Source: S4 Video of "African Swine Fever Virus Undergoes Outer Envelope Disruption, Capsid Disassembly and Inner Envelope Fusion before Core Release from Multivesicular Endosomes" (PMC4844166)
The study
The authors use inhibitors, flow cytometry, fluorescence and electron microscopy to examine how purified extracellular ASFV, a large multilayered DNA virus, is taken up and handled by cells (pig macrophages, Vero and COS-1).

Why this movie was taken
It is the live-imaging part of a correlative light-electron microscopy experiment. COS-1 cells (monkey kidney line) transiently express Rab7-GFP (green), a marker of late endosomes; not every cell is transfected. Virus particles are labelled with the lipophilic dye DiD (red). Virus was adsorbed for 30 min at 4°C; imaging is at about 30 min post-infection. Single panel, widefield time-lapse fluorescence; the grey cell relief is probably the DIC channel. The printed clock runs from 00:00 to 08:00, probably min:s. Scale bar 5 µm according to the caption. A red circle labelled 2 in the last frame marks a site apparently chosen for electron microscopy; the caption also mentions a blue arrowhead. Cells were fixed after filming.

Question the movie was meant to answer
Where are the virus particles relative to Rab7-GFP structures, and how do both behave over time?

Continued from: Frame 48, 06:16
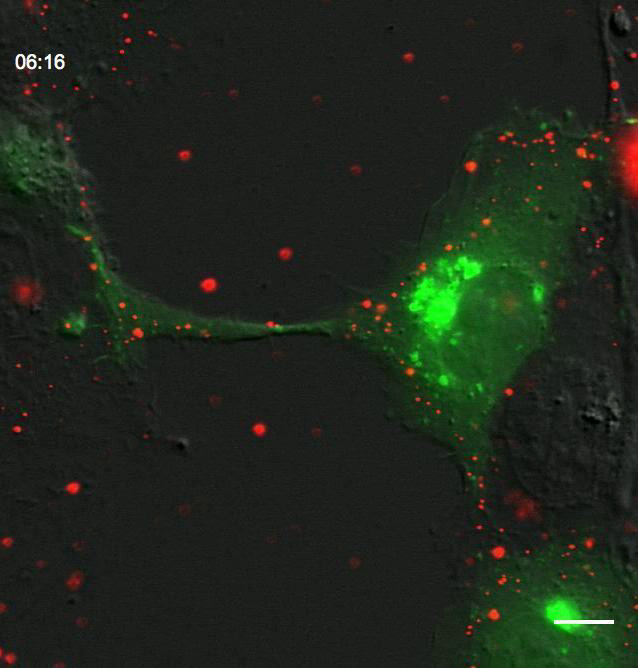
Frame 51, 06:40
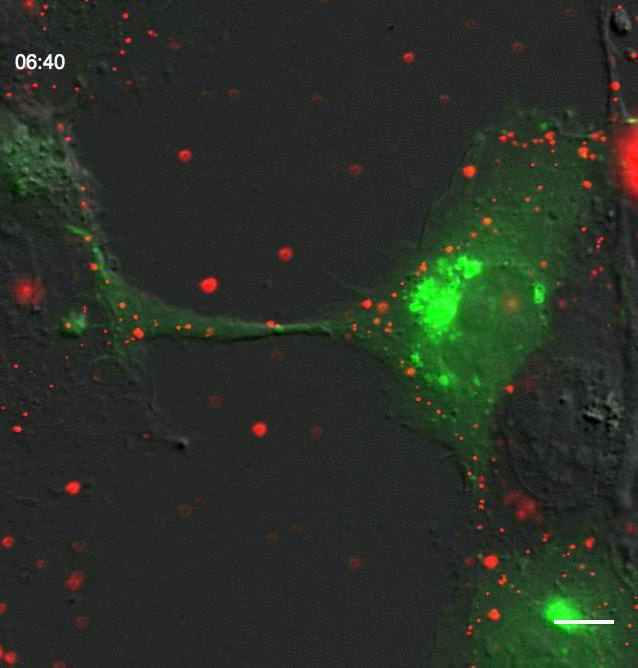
The late endosomes and virus carriers have settled into separation: neither pair that came apart re-engages over these 24 s. The small late endosome at the outer flank stays about a micrometre from its former virus neighbour, and the spot above the cluster remains clear of the Rab7-GFP membrane. Renewed contact would have favoured a lingering tether, so this fits encounters that were transient or only apparent in projection.

What movement remains is local. The marked virus near the upper-left margin holds still, then steps about 0.6 µm inward in the last eight seconds, still with its compact Rab7-GFP signal; a brief motor pull would fit. The large spot beside the lower process shifts about 1.3 µm away from the central cell, fastest mid-interval; its size still suggests an aggregate. Small Rab7-GFP vesicles at the nucleus's lower edge shift about 0.5 µm inward.

The paired late endosomes again show an open lumen, so their compact look at 06:16 was probably defocus; whether they remain two compartments is unclear.

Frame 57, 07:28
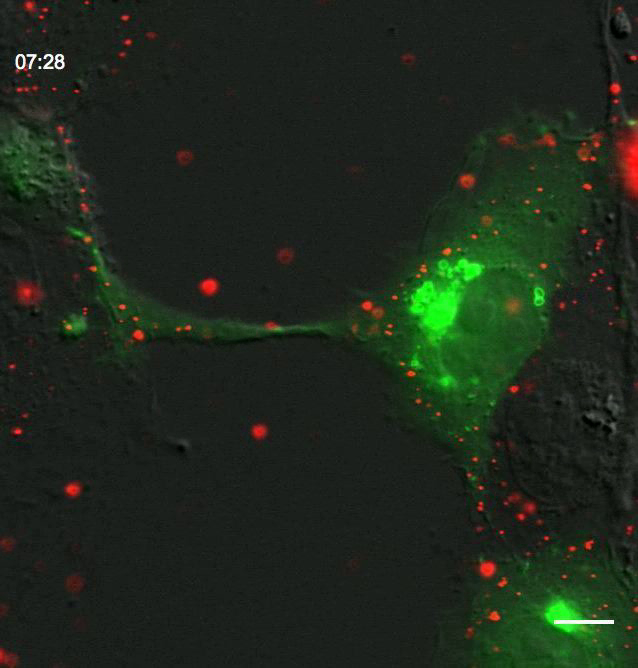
Most virus and the clustered late endosomes keep apart, but the virus that the arrowhead now marks, the particle followed before, probably sits in a Rab7 compartment of its own. Its compact Rab7-GFP signal is still centred on it in focus at 07:12-07:20, although no ring is resolved. It moves about 0.6 µm inward from the upper margin over 48 s: a step of about 0.35 µm, some 16-24 s nearly still, then a slow creep. That is far gentler than its earlier outward run and fits an endosome held in the cortex or weakly pulled by motors. It remains several micrometres from the cluster; its faint halo at the end is defocus.

The faint DiD spot at the main cluster's lower edge also persists into this interval, overlapping Rab7-GFP without a visible boundary.

The paired late endosomes across the nucleus now resolve as two rings, so they have not fused in these minutes despite prolonged contact. This settles the doubt left at 06:40, and fits tethering, or a fusion step that is limiting.

The small late endosome at the outer flank stays about a micrometre from its former virus neighbour. The blurred DiD patch beside the lower process resolves into several spots as focus rises, so it is a group of particles.

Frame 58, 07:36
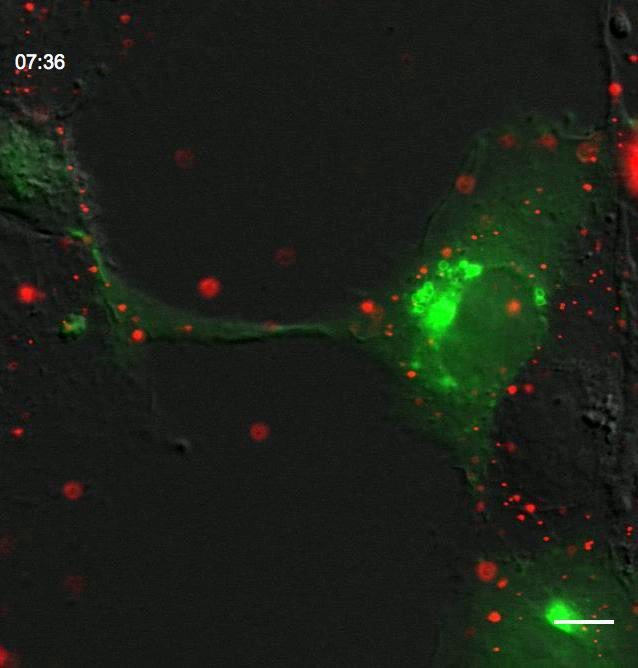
The late endosomes and virus carriers hold their arrangement over these eight seconds, and what changes is mainly which depth of the cell is in view. Substrate-bound particles blur while the DiD spot over the nucleus sharpens, so focus has risen and that particle lies high in the cell, probably on or just under the membrane arching over the nucleus. Rab7-GFP is also about 15-25% dimmer in both cells, which the focus change may explain.

At this level, a small DiD spot shows within the Rab7-GFP signal just below the main cluster, and a fainter hint lies on the wall of the cluster's outer rings. Because they appear with the focus change, they are not evidence of delivery, and no ring clearly encloses either. The spot below the cluster lies more than a micrometre from the faint one seen at the cluster's edge before, so virus overlaps late endosomes at more than one depth and may be beside or within them.

The paired late endosomes remain two rings, so still no fusion. The marked virus shifts only about 0.2 µm while blurring, too little to call transport.

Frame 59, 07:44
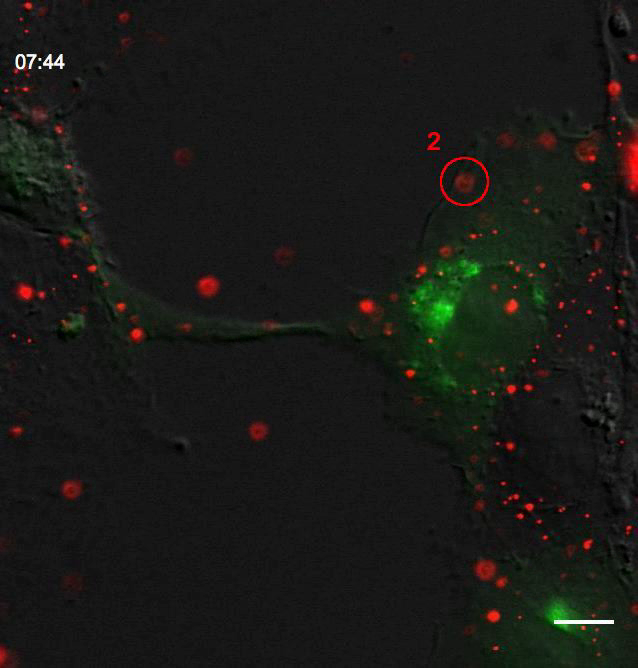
The virus chosen for electron microscopy (circle 2) lies near the cell's upper-left margin, about 7 µm from the nearest perinuclear late endosome ring. Whether it still has Rab7-GFP cannot be judged now, because the signal has faded and the particle is out of focus; while in focus it carried a compact Rab7-GFP signal. Its shift of 0.1-0.2 µm is close to that of particles on bare substrate, so it is not being transported. Electron microscopy could show whether it is enclosed by a vesicle membrane, which this out-of-focus spot cannot.

Rab7-GFP dims by about 60% in separate cells at once, and the cytosolic haze fades along with the membranes. Release of Rab7 from endosomes should have raised the haze, so imaging conditions or a cell-wide change in GFP fluorescence are likelier causes. The loss of resolved rings, including the paired late endosomes', is therefore not evidence of fusion.

More DiD spots show around and over the nucleus, probably at a newly focused depth rather than from a burst of transport. The spots below the cluster and among its outer membranes persist, which strengthens the case for virus near late endosomes at this depth, but neither is visibly enclosed.

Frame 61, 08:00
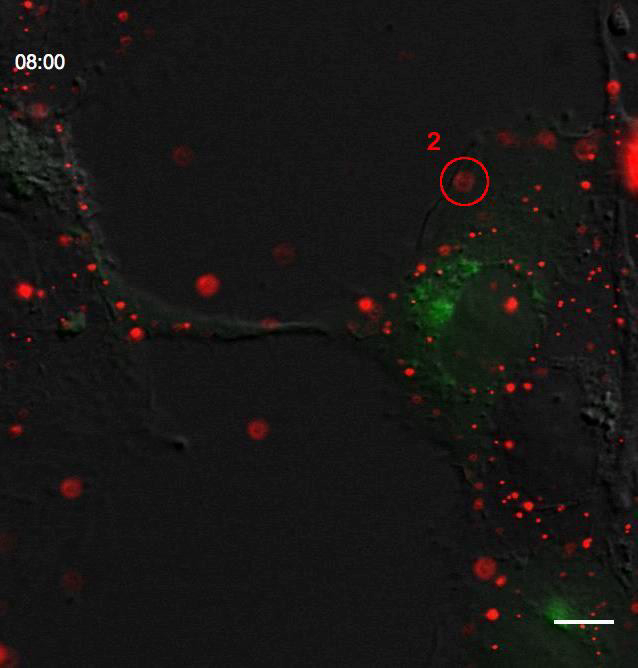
Virus makes no clear runs as the movie ends. Once the 0.2-0.3 µm shift shared with substrate-bound particles is discounted, DiD spots around the nucleus, along the cell margins and in circle 2 move at most about 0.2 µm over 16 s, an interval in which some carriers earlier travelled about a micrometre. Virus movement had already become quieter in the previous minutes, so this is weak evidence for an arrest, and the late endosomes are now too dim to follow. Rab7-GFP falls by another half in separate cells, membranes and haze together, while DiD stays bright; only about 15% of its 07:28 level is left. Gradual bleaching fits poorly with so late and quick a loss. Fixative reaching the cells could explain it, since GFP fluorescence falls with acidification and common fluorescent proteins tolerate aldehyde imperfectly (PMC9718679), but the time of fixation is not shown, and changed imaging or display is possible.

The spots below and within the perinuclear cluster stay put without visible enclosure, and the circled virus can no longer be tested for Rab7-GFP. Overall, the movie shows reversible approaches between virus and late endosomes and one marked virus that probably travelled with a Rab7-GFP signal; no moment of delivery is seen. Electron microscopy could resolve what encloses it.

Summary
Endocytosed cargo normally passes from early endosomes to Rab7-positive late endosomes, where acidification and lysosomal fusion follow. In the central COS-1 cell, Rab7-GFP late endosomes stayed clustered beside the nucleus, several as rings, while most resolved virus lay outside them. The virus marked by the arrowhead was probably different: a compact Rab7-GFP signal stayed centred on it until 07:20, including through a 2.8 µm outward run (04:40–04:56). Other virus moved in starts, pauses and reversals, as expected of endosomes pulled by opposing motors; one particle shuttled beside the nuclear lobe and left by 05:04. Three approaches brought virus and late endosomes together: a DiD spot lay against an isolated ring, with a brief gap, from about 01:20 to 05:20; a small Rab7-GFP vesicle overlapped a virus spot near the thin process (03:04–03:44); and a small late endosome travelled to a virus particle at the outer flank (contact about 04:32–05:20). The first and third pairs separated without visible enclosure. After 07:28, rising focus showed more virus around and over the nucleus, and Rab7-GFP lost about 85% of its signal by 08:00, possibly because fixative arrived.

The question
The movie answers this partly. In the planes sampled, virus lay mainly along cell margins, in the thin process and around the cluster. None was resolved inside a Rab7-GFP ring, although the marked virus, later circled for electron microscopy, moved with a Rab7-GFP signal that particles of similar brightness on bare substrate lacked. It was therefore probably in, or attached to, a small Rab7 compartment. A faint DiD spot also overlapped the cluster's lower edge for most of the movie. In another movie of this study, DiD fills or sits inside some Rab7-GFP rings, so enclosure can be seen when the compartment is large enough. Earlier work found ASFV cores with late compartments at 30–60 min (PMC3486801), which fits. The late endosomes mostly jostled near the nucleus, with one clear outward excursion. Widefield imaging, bright clustered Rab7-GFP and 8 s sampling leave virus at other depths undecided.

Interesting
1. Virus and late endosomes can stay adjacent for minutes and then part. Docking may be reversible, or fusion may fail, but passing at different depths could look the same. Confidence is low to moderate. Fast three-dimensional imaging with and without HOPS depletion would test whether contacts are real tethers.

2. A virus carrier with Rab7-GFP signal can run outward, away from the cluster. Rab7 can recruit kinesin through FYCO1 in other cells (PMC6331085), so entry into the late pathway need not mean steady inward transport. Confidence is high for the run and moderate for the Rab7 association, since no ring is resolved. The planned electron microscopy, or FYCO1 depletion, would test this. Virus without visible Rab7-GFP also moves both ways, probably in early endosomes; Rab5 co-imaging and surface quenching would separate these from surface aggregates.

3. The paired late endosomes across the nucleus remained two rings from 00:56 to at least 07:36. Fusion may be limiting, or Rab7 overexpression may stabilize tethered pairs. Confidence is high that no merger was visible, but low for the cause. Endogenously tagged Rab7 and a content-mixing assay would help.

